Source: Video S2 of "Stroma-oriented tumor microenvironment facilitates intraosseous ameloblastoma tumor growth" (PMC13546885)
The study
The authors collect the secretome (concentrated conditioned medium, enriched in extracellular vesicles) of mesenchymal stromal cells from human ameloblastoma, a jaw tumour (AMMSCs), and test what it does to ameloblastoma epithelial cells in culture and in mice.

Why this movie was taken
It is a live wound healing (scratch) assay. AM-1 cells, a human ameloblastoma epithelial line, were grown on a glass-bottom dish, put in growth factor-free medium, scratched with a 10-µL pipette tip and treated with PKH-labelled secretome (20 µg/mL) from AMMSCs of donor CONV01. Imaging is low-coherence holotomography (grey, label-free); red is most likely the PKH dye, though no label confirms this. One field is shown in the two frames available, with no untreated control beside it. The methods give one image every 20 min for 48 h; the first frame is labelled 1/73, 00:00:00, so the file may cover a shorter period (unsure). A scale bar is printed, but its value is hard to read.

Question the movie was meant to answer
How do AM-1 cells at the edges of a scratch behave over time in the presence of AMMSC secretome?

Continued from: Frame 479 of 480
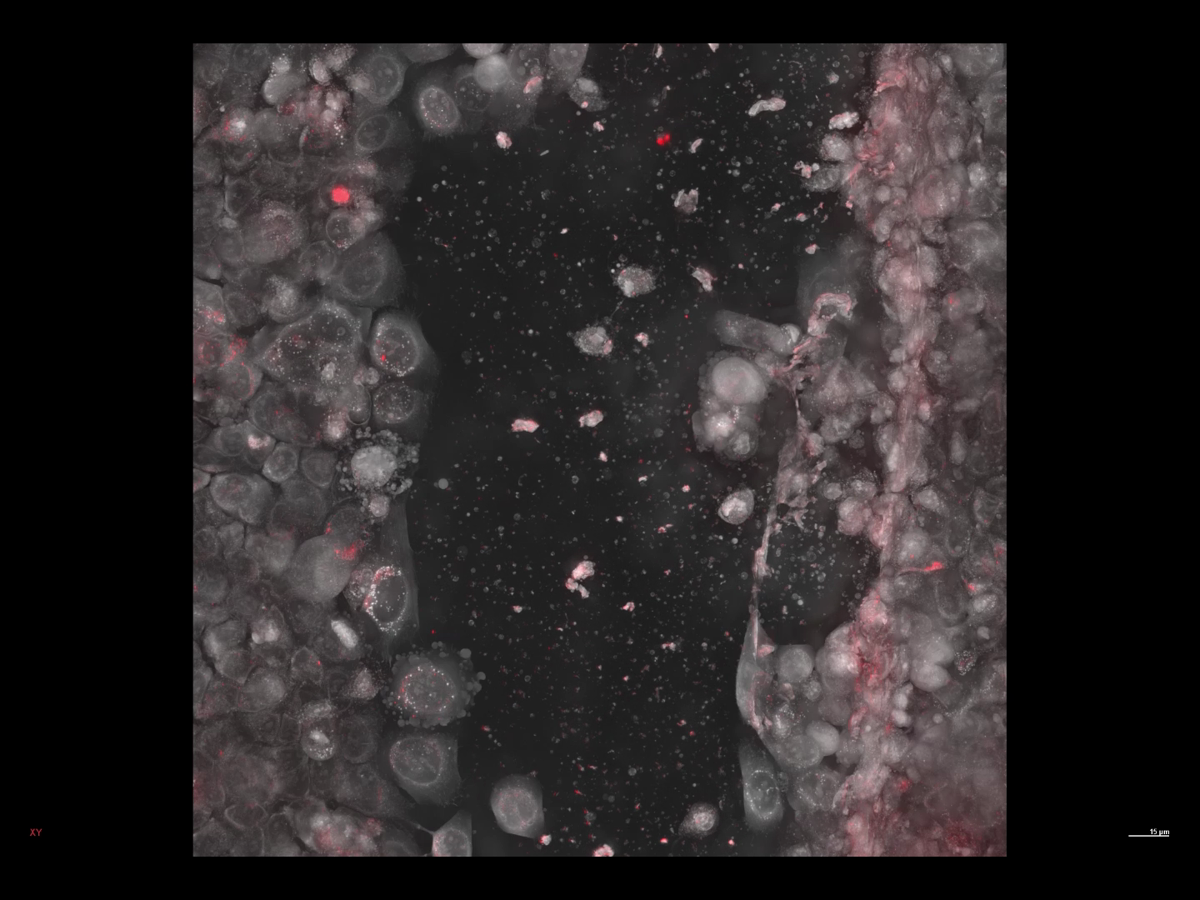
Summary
Wounding leaves AM-1 cells at both margins rounded and poorly anchored. For about 9 h they mostly rearrange: the hanging clump compacts and loosens, one damaged cell condenses and dies, and the margins stay put (frames 1-96). Fringes appear from about 9:40, partly from flat cells behind or beneath edge bodies that stay rounded; some of these bodies never spread. One cell crawls about 45 µm along the edge (frames 134-190), and spreading becomes widespread after 18:00 (frame 241). The clock stops at 22:40 and time is probably missing there, so later times are approximate; the movie ends at 46 h or somewhat later.

Leadership then passes between neighbours: the first leader's fan retracts, and the cell above protrudes, captures a PKH-positive particle and moves its nucleus outward (frames 287-395). The cleaner margin gains about 20 µm on average, most at its top, where cells outside the field may contribute. Cells divide in the sheet from 9 h and at both margins later, once into three. Most daughters respread, while one crawls away. Cells at the damaged margin bridge to the strand. The wound remains open.

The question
The movie answers this partly. In the presence of secretome, AM-1 edge cells stay rounded for many hours (frames 1-96), then flat cells form a joined border (frame 241) and advance unevenly, with unstable leaders and many divisions (frames 287-455). Spreading and reversible blebbing coexist with one probable apoptosis at the end (frame 479). This describes behaviour, not effect: without an untreated scratch, the secretome could be speeding, slowing or not changing migration. PKH puncta lie on moving and stationary cells alike, and bright puncta on the cleaner sheet become scarcer, through bleaching, dilution or processing. One cell clearly collected a particle of about 3 µm, but that is probably an aggregate and could lie on its surface. One field, with one badly damaged margin, cannot represent the whole culture.

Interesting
1. *A long delay before spreading.* The first clear fringes took over 9 h. In the study's companion movie, sparse unscratched AM-1 cells exposed to labelled secretome are already spread at the start, so scratch damage or crowding is a likelier cause than inability to spread. Compare vehicle, vesicle-depleted and dye-only treatments on bare and fibronectin-coated glass, imaging paxillin and Rac activity.

2. *Division continues without added growth factors, with mixed outcomes.* Divisions are clear, including a probable three-way one; the secretome could itself supply mitogens. Blebbing usually reverses, so it is poor evidence of death. Use H2B and E-cadherin reporters with a caspase-3/7 dye, and block proliferation to measure its contribution to closure.

3. *The strand acts as a foothold.* Cells bridged to it, divided and flattened there while much of the nearby clump stayed round, suggesting that anchorage limits spreading. Confidence is moderate, since proximity could explain it. Stain it for matrix and membrane, laser-cut it and watch for recoil, or offer patterned fibronectin lines.

4. *A leader collects a PKH-positive particle.* Its spike pulled the particle in and the cell kept it beside its nucleus to the end. Capture is clear, internalisation is not. Use optical sections, a surface quencher and a dye-only control.

